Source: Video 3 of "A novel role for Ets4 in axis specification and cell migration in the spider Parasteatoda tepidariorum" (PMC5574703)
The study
The authors sequenced transcriptomes of early spider embryos, picked out the transcription factor gene Pt-Ets4, and test what it does by knocking it down and by expressing it in cells outside its normal place.

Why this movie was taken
It is part of the misexpression tests. At late stage 1, capped mRNA was injected into single cells of living embryos, so that a small clone of marked cells forms. Two embryos are shown side by side. Left (A), control: EGFP-NLS alone. Right (B): EGFP-NLS plus an EGFP-Pt-Ets4 fusion. Green is EGFP in the nuclei of the clone; both proteins go to the nucleus, and EGFP-NLS was added in B because it gives a bright, lasting signal. Grey shows the rest of the embryo. Filmed at room temperature; the printed clock runs from 0 h (stage 3) to 46 h (stage 8). Frame interval and scale are not given.

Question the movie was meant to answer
Does expressing Pt-Ets4 in a clone change the position, number, shape or arrangement of its cells over time, compared with the control clone?

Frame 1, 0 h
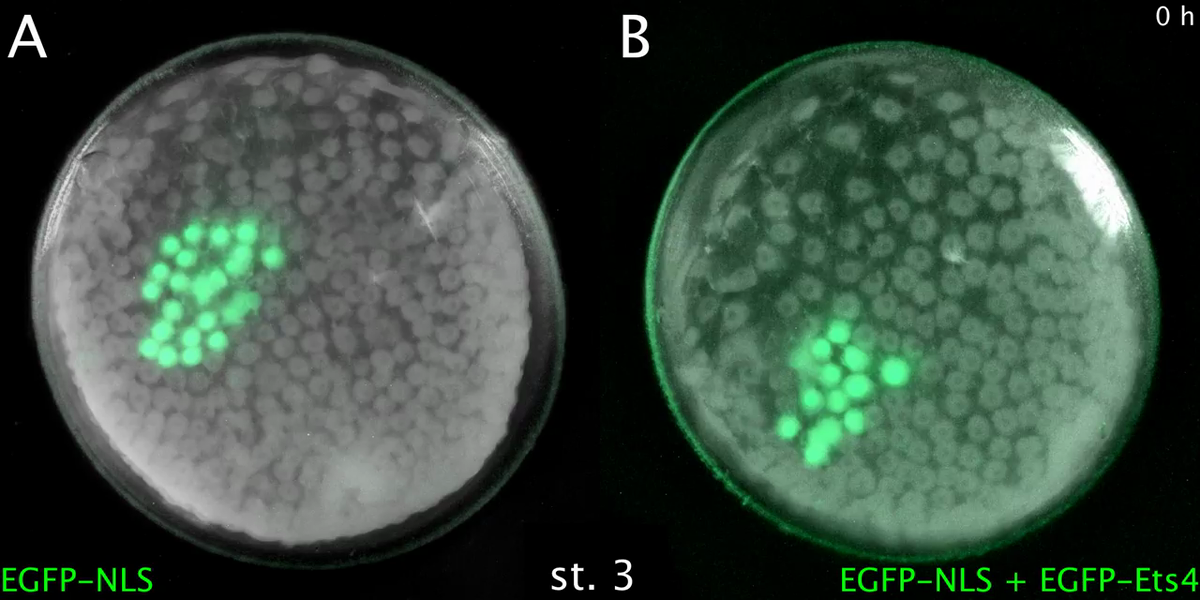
The spider embryo is a thin, continuous layer of blastoderm cells over a large yolk mass. From other work, around stage 3 most of these cells shrink, push out their yolk and condense into a germ disc, while the rest stay flat and yolk-rich on the opposite, extraembryonic side (PMC4982120). An internal group, the cumulus, forms at the disc centre and later migrates to the rim under the epithelium, signalling with BMP to break radial symmetry and set the dorsal side. Pt-Ets4 is among the genes that control this migration (PMC11083766), so the experiment asks whether the factor alone can change the behaviour of ordinary blastoderm cells.

Both embryos are still at the open blastoderm stage. Each pale, rounded island is probably the cytoplasm around one nucleus, and the dark gaps are probably the yolky outer parts of cells that already touch. The islands are sparser on one side and more crowded on the other, consistent with a disc beginning to condense. Each clone, probably the descendants of one injected cell, lies as a coherent patch among unlabelled neighbours. The control has roughly two dozen EGFP-positive nuclei, the Ets4 clone about fourteen with a few set slightly apart. One frame cannot show whether Ets4 causes that difference, because injection timing, clone position or overlapping nuclei could too. Ets4 cells show no obvious sorting or internalisation yet, so these patches are the baseline.

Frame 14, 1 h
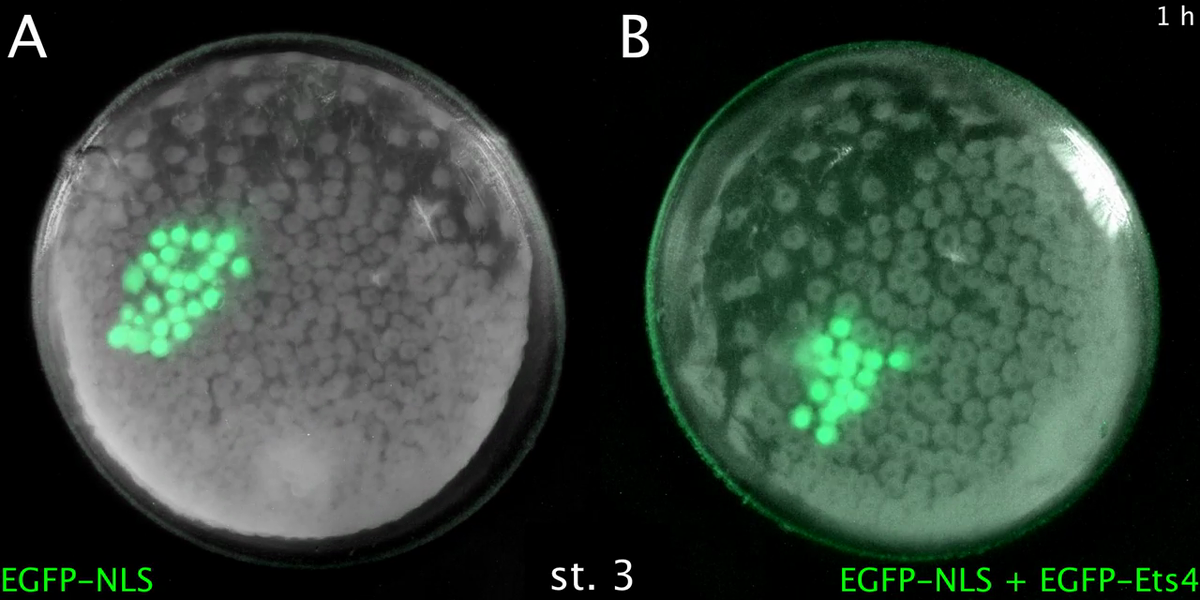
The blastoderm is condensing into the germ disc. In both embryos unlabelled cells crowd on one side and the dark gaps between their pale centres narrow, while the opposite side is left with fewer, wider cells and more exposed yolk. In this species the disc forms by coordinated cell-shape change, as cells shrink and extrude yolk, and not by single cells migrating together (PMC4982120). The cell borders that would show this are not marked here.

Both clones take part as coherent patches and shrink by about the same amount, each losing nearly a fifth of the area it spans. The control clone also shifts sideways with little mixing into its neighbours, while the outlying Ets4 cells draw closer to their core. Some control cells appear to divide, out of step with one another: EGFP blurs through a cell, then reappears in smaller, separate nuclei, as expected when the nuclear envelope breaks down and EGFP-NLS is re-imported. The indistinct central nuclei at 0 h were therefore probably dividing cells. A large outlying Ets4 nucleus gives way to two smaller ones, so at least one Ets4 cell probably divides too.

Because the control compacts equally, disc condensation alone explains the Ets4 compaction so far; no cells have clearly sorted out or internalised.

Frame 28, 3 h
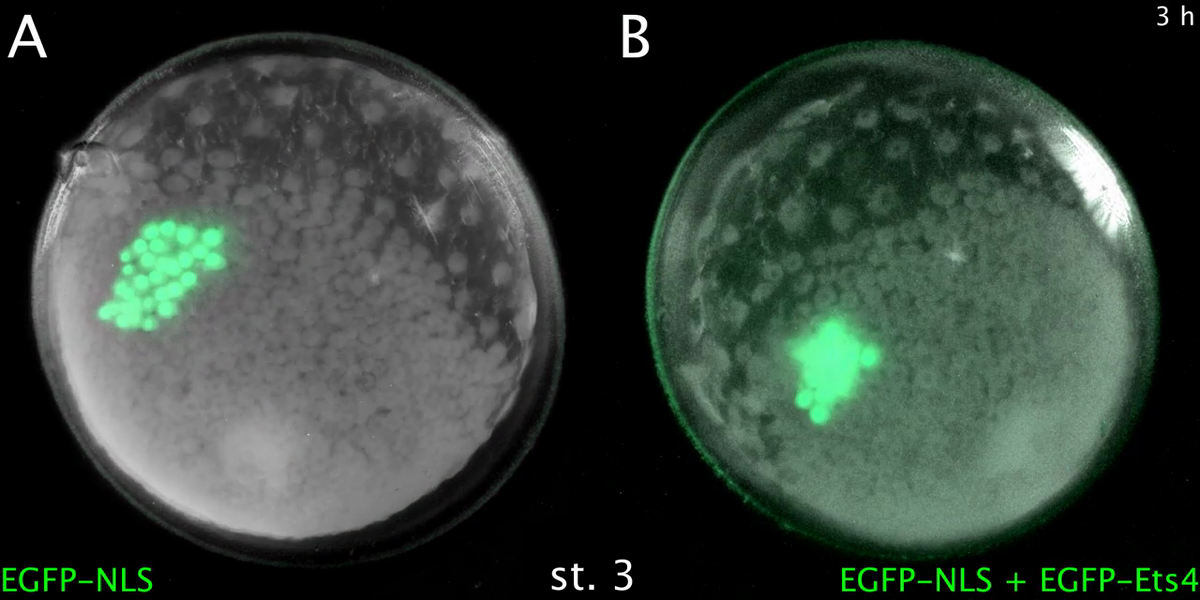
The germ disc continues to condense into a dense epithelium. Unlabelled cells lose most of the dark gaps between their centres, and in both embryos a clearer boundary now separates the disc from the sparse, spread-out extraembryonic cells. A pale patch within each disc may be the thickening at its centre, though this view cannot confirm internal cells.

The control clone contracts substantially with its surroundings, to about 60% of the area it spanned at 0 h, while its nuclei stay mostly distinct. Divisions remain asynchronous: a diffuse EGFP cell at its edge is replaced by two small nuclei, and later another cluster at one end blurs and then shows smaller nuclei.

The Ets4 clone contracts only somewhat more, to about 55%, but its arrangement begins to differ. Outlying cells approach the core, where nuclei gradually merge into one bright mass between about 2 and 3 h. In this study's companion movie of membrane-marked clones, Ets4 cells narrow their outer faces over the first few hours and sink from the surface, while control cells stay in the sheet. The same apical constriction probably begins here. Accumulating EGFP, whose glare hides nuclear borders, or division could also contribute, and this nuclear marker does not show internalisation directly.

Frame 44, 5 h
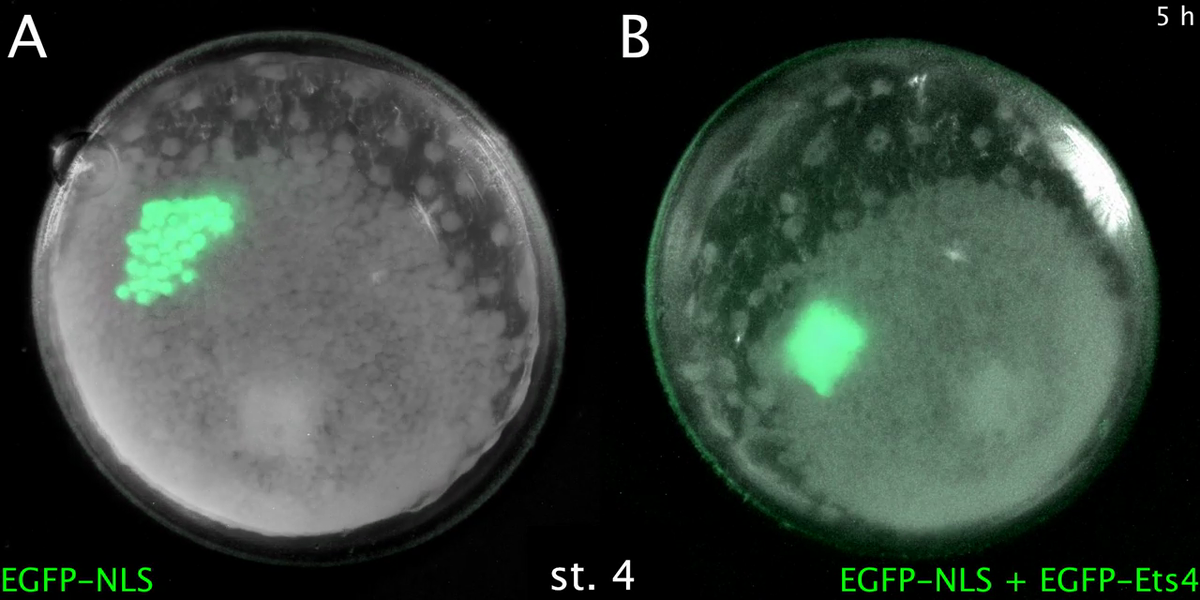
Both embryos reach stage 4 as the germ disc closes into a tighter epithelium. Unlabelled cells lose most of their visible gaps, most clearly in the Ets4 embryo, where the disc gains a smooth rim against the sparse extraembryonic cells. The pale patch in each disc is more sharply defined and is probably the primary thickening that gives rise to the cumulus. Patch and clone shift the same way in each embryo, so this looks like movement of the whole disc, not cumulus migration.

The two clones now part ways. The control clone almost stops contracting and stays at about 60% of its starting area, an elongated patch of mostly separate nuclei, with local EGFP blurring that suggests continued division. The Ets4 cells keep drawing in, to a little over 40%. The last protruding nuclei are gathered first at the side and then at the lower tip, leaving a compact, roughly diamond-shaped mass well away from the endogenous thickening. Because disc condensation no longer shrinks the control clone, this further gathering is probably driven by Ets4. Apical constriction and sinking, as seen in the study's membrane-marked Ets4 clones at a similar age, are its likely cause, though glare here hides depth.

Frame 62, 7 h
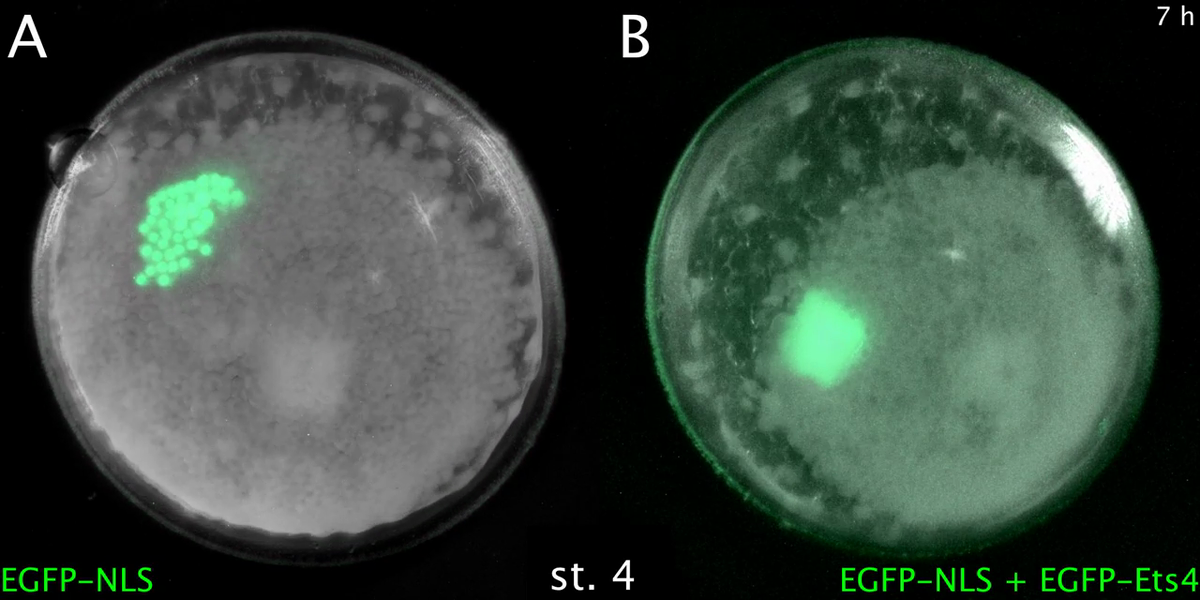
Both embryos refine the stage 4 germ disc, and the two clones keep their different arrangements. In the control, the disc and its pale central thickening shift together toward the sparse side, narrowing the exposed yolk there. The thickening appears to move further than the clone, but surface curvature distorts such distances, so this is not evidence of cumulus migration. In the Ets4 embryo, the thickening also shifts, while the extraembryonic cells turn paler and less distinct, probably because they are flattening over the yolk.

Control nuclei stay in an elongated patch and become easier to separate, particularly at the end nearest the thickening, as expected for cells that remain side by side in the epithelium. The Ets4 clone holds its compact mass near the disc rim, its outline only slightly broader and squarer. Ets4 cells therefore seem to sustain their clustering rather than tighten further. No cells visibly leave the group, and stacking or internalisation remains unresolved beneath the EGFP glare.

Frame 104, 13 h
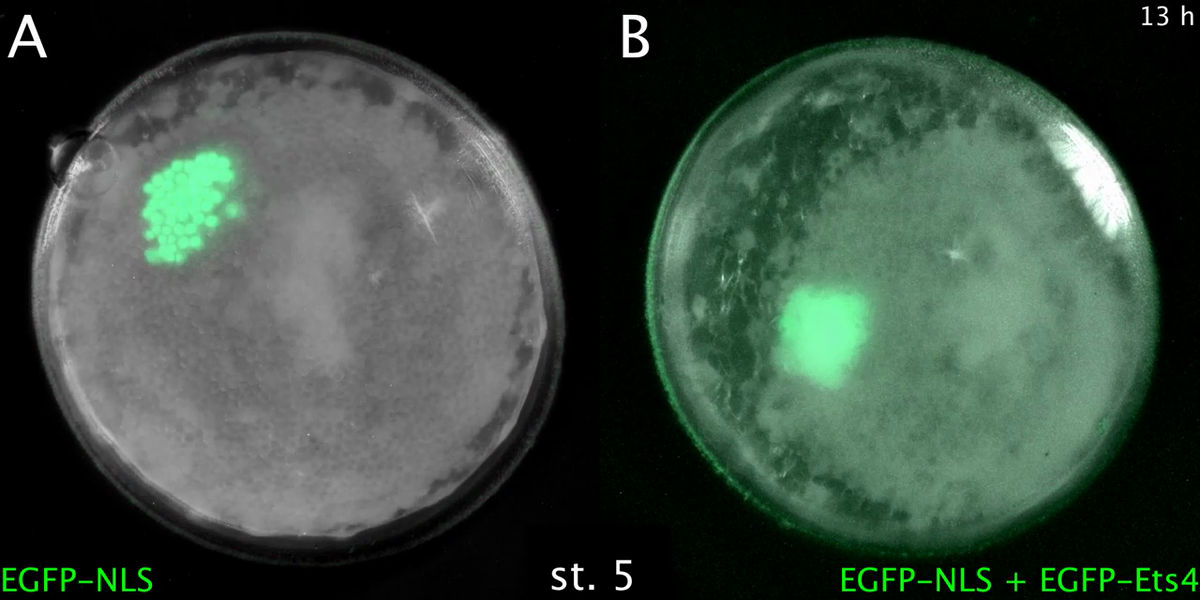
The embryos enter stage 5, and the control's cumulus now appears to migrate. The central thickening first broadens irregularly, then lengthens toward the sparse side, and by 13 h its leading part lies well ahead of a paler trail. The clone and disc rim shift far less, so whole-disc movement no longer explains this. From other work, cumulus cells travel beneath the epithelium while sending BMP signals to the cells above. In the Ets4 embryo the thickening also turns irregular, and by 13 h its bulk has begun to extend toward the sparse side, though less sharply, so its own cumulus is probably setting off as well.

Control cells keep dividing in the surface layer: smaller nuclei appear at the clone's far end from about 11 h, and by 13 h the patch is more crowded, with one dim, blurred edge nucleus that may be in mitosis.

The Ets4 clone stays a compact mass at the disc rim, its edge slightly softer by 13 h. Its cells show clustering without obvious cumulus-like migration so far. The softer edge could reflect cells at greater depth, division or glare, so internalisation remains unproven.

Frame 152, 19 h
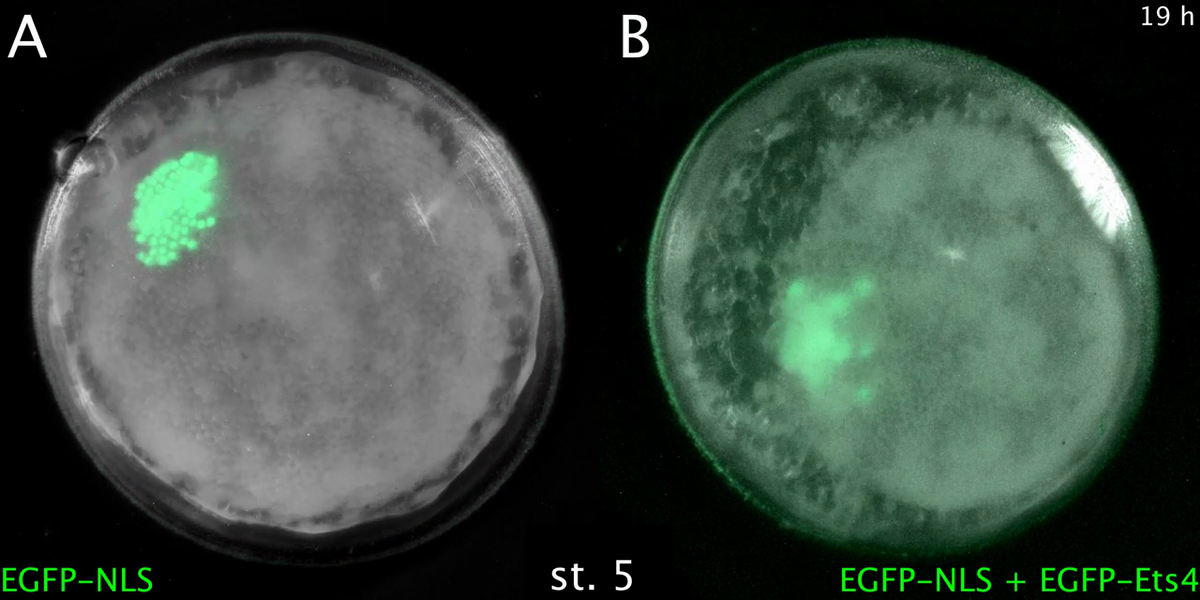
The Ets4 clone stops holding together. From about 14-15 h its corners push out, first on the side facing the disc centre. By 17-18 h these have become lobes with a few blurred spots separating, and by 19 h the spots lie just beyond a shrunken core at the disc rim. Its cells have probably switched from clustering to active movement, as cumulus cells do. They do so soon after the embryo's own cumulus sets off, and other work finds no migratory cells in this species before stage 5 (PMC4982120), so motility may depend on stage as well as Ets4. Bright EGFP area in the clone falls by about 60% between 16 and 19 h while the control clone's stays steady. This fits cells lying deeper and spreading apart, but loss of the reporter could also dim them, so depth remains inferred.

The control clone stays a cohesive sheet of smaller, more numerous nuclei, as expected from continued division within the epithelium. A single EGFP spot appears just off its edge at about 13.5 h, shifts to the adjacent rim and disappears by 17 h; it may be one cell that left the clone.

In the control, the cumulus separates from its trail by 14 h as a rounded patch and then nears the rim, supporting migration, while the central remnant spreads and fades. The Ets4 embryo's cumulus can be followed too: a pale patch parts from the broken-up centre by about 16 h and lies near the sparse rim by 19 h.

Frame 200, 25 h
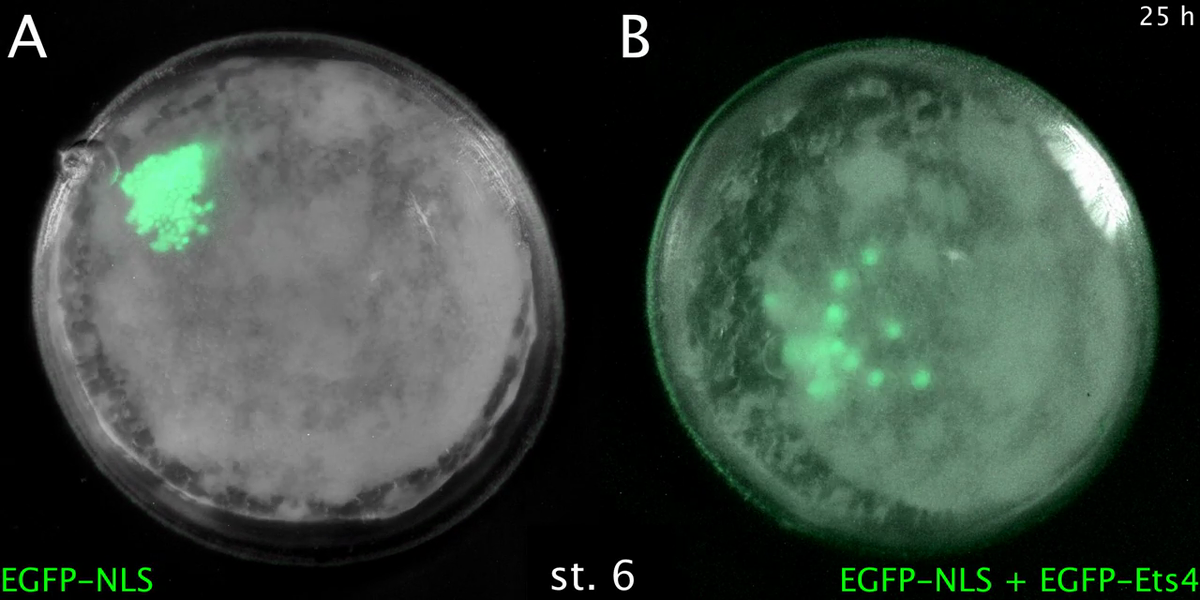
The Ets4 cells now leave their cluster and spread as individuals. From about 21 h the earlier lobes resolve into separate rounded spots, and by 25 h roughly eight or more lie scattered, mostly toward the disc centre, around a dimmer residual core. They advance at different rates and fan out, unlike the cumulus, which travels as one group; in a tarantula, though, cumulus cells also lose contact and spread at about stage 6 (PMC7128004). Their passage among unlabelled cells argues for active migration, probably beneath the epithelium, though depth is still not shown. The spots are about as wide as Ets4 nuclei were at 0 h, whereas control nuclei have become clearly smaller and more numerous. This suggests that Ets4 cells divide less, although blur from depth would also enlarge them, and overlap in the core and lost EGFP prevent a count.

Control cells remain one coherent patch, which narrows into a wedge as crowded nuclei overlap, as expected if the epithelium is being remodelled.

Stage 6 begins at about 22 h. The Ets4 embryo's presumed cumulus reaches the rim and stands out there as a pale patch from about 21-22 h. Tissue near the cumulus site in both embryos turns darker and mottled, perhaps the start of dorsal field opening. In the control a separate dark crescent of extraembryonic cells also appears along the opposite rim.

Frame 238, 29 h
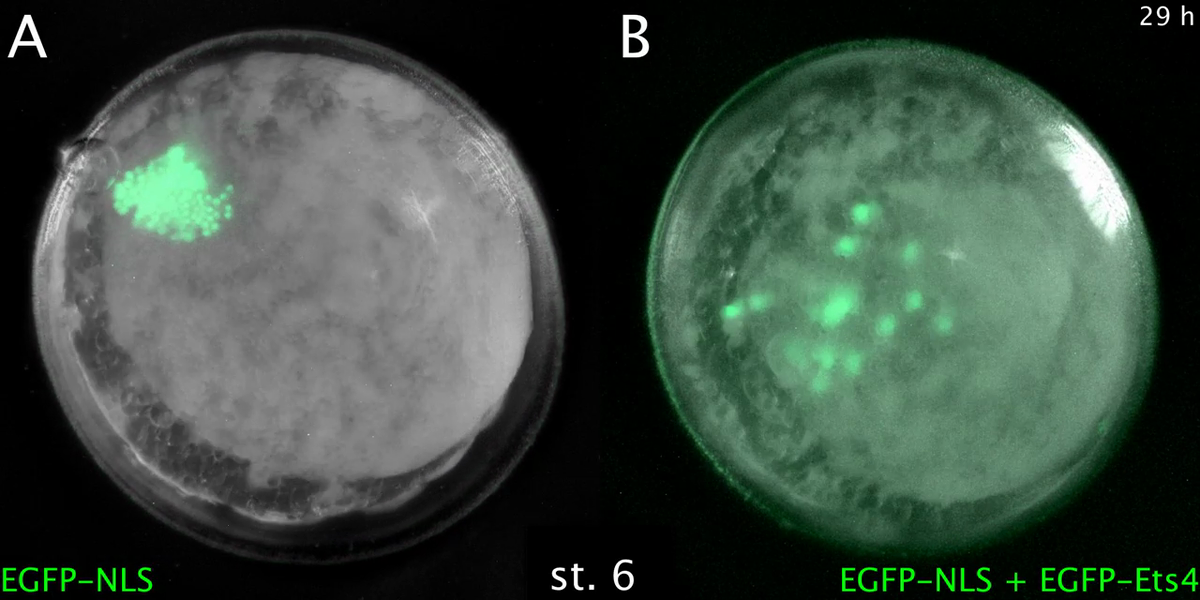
The Ets4 cells continue to disperse, and their residual core breaks up. Between about 27 and 29 h the dim mass resolves into a bright, elongated cluster and a separate group of three or four cells, leaving roughly a dozen visible spots. The rise probably reflects overlapping cells separating, since no division is evident. Dispersal also has no single direction: two cells now sit at the darker rim, moving away from those that headed inward.

Some of this movement is probably passive. In the last hour several disc-side cells shift the same way, toward the presumed dorsal side, as though carried by tissue remodelling. The opposite movement at the rim and the changing spacing still favour individual motility. Depth remains unproven.

The control clone stays one patch but changes from a wedge into a broader fan, mainly after 28 h, with nuclei separating at one end. The mottled region near each presumed cumulus site expands and the Ets4 embryo's pale patch fades, strengthening the case for dorsal field opening.

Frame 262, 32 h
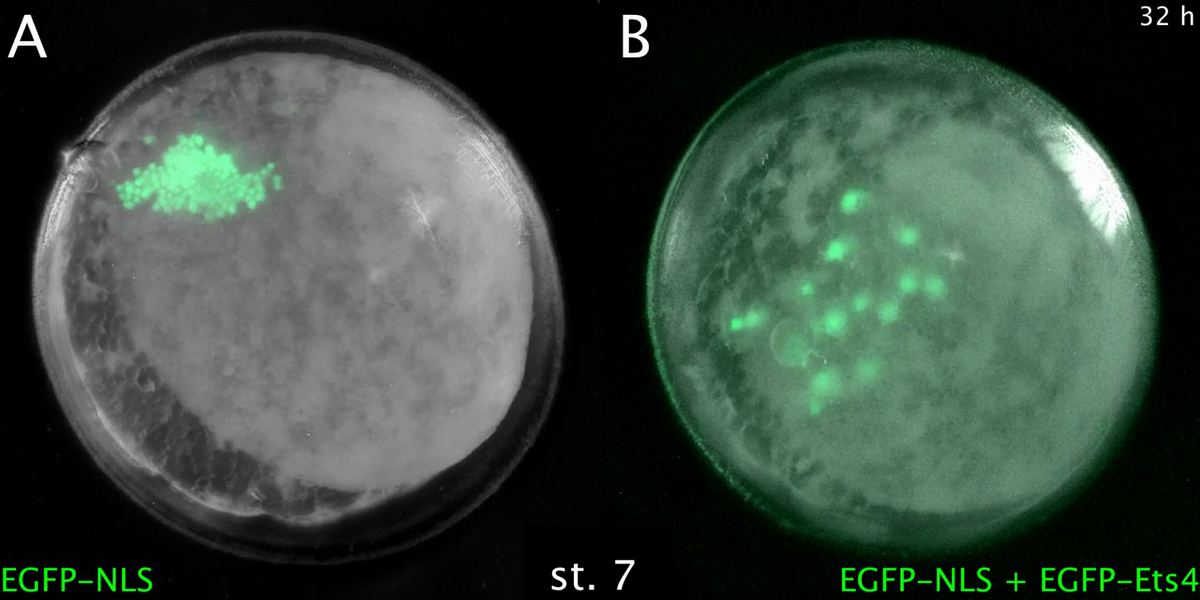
Both embryos enter stage 7, when, from other work, the opening dorsal field converts the disc into a germ band. Mottling spreads on the control's cumulus side between the clone and the rim, and the darker mottled region in the Ets4 embryo becomes more extensive, fitting continued opening. The control's other dark zone, a crescent of large cells along the rim opposite the cumulus site, also widens. It is probably extraembryonic tissue exposed as the disc rim shifts and not the dorsal field.

The control clone reports how this remodelling deforms the epithelium. It stretches steadily from a fan into a long, flat-based triangle, with a tail of nuclei reaching into the disc. Cells probably exchange neighbours as the tissue elongates while staying in one sheet. Some nuclei briefly blur around 31 h, perhaps in division.

The Ets4 cells finish breaking up their last bright cluster: one small spot separates inward by 31 h and another lies apart by 32 h, though division could also produce these. Disc-side cells keep drifting together toward the presumed dorsal side while those on the opposite flank barely follow. Much of this slow drift is therefore probably carriage by stretching tissue rather than fresh migration.

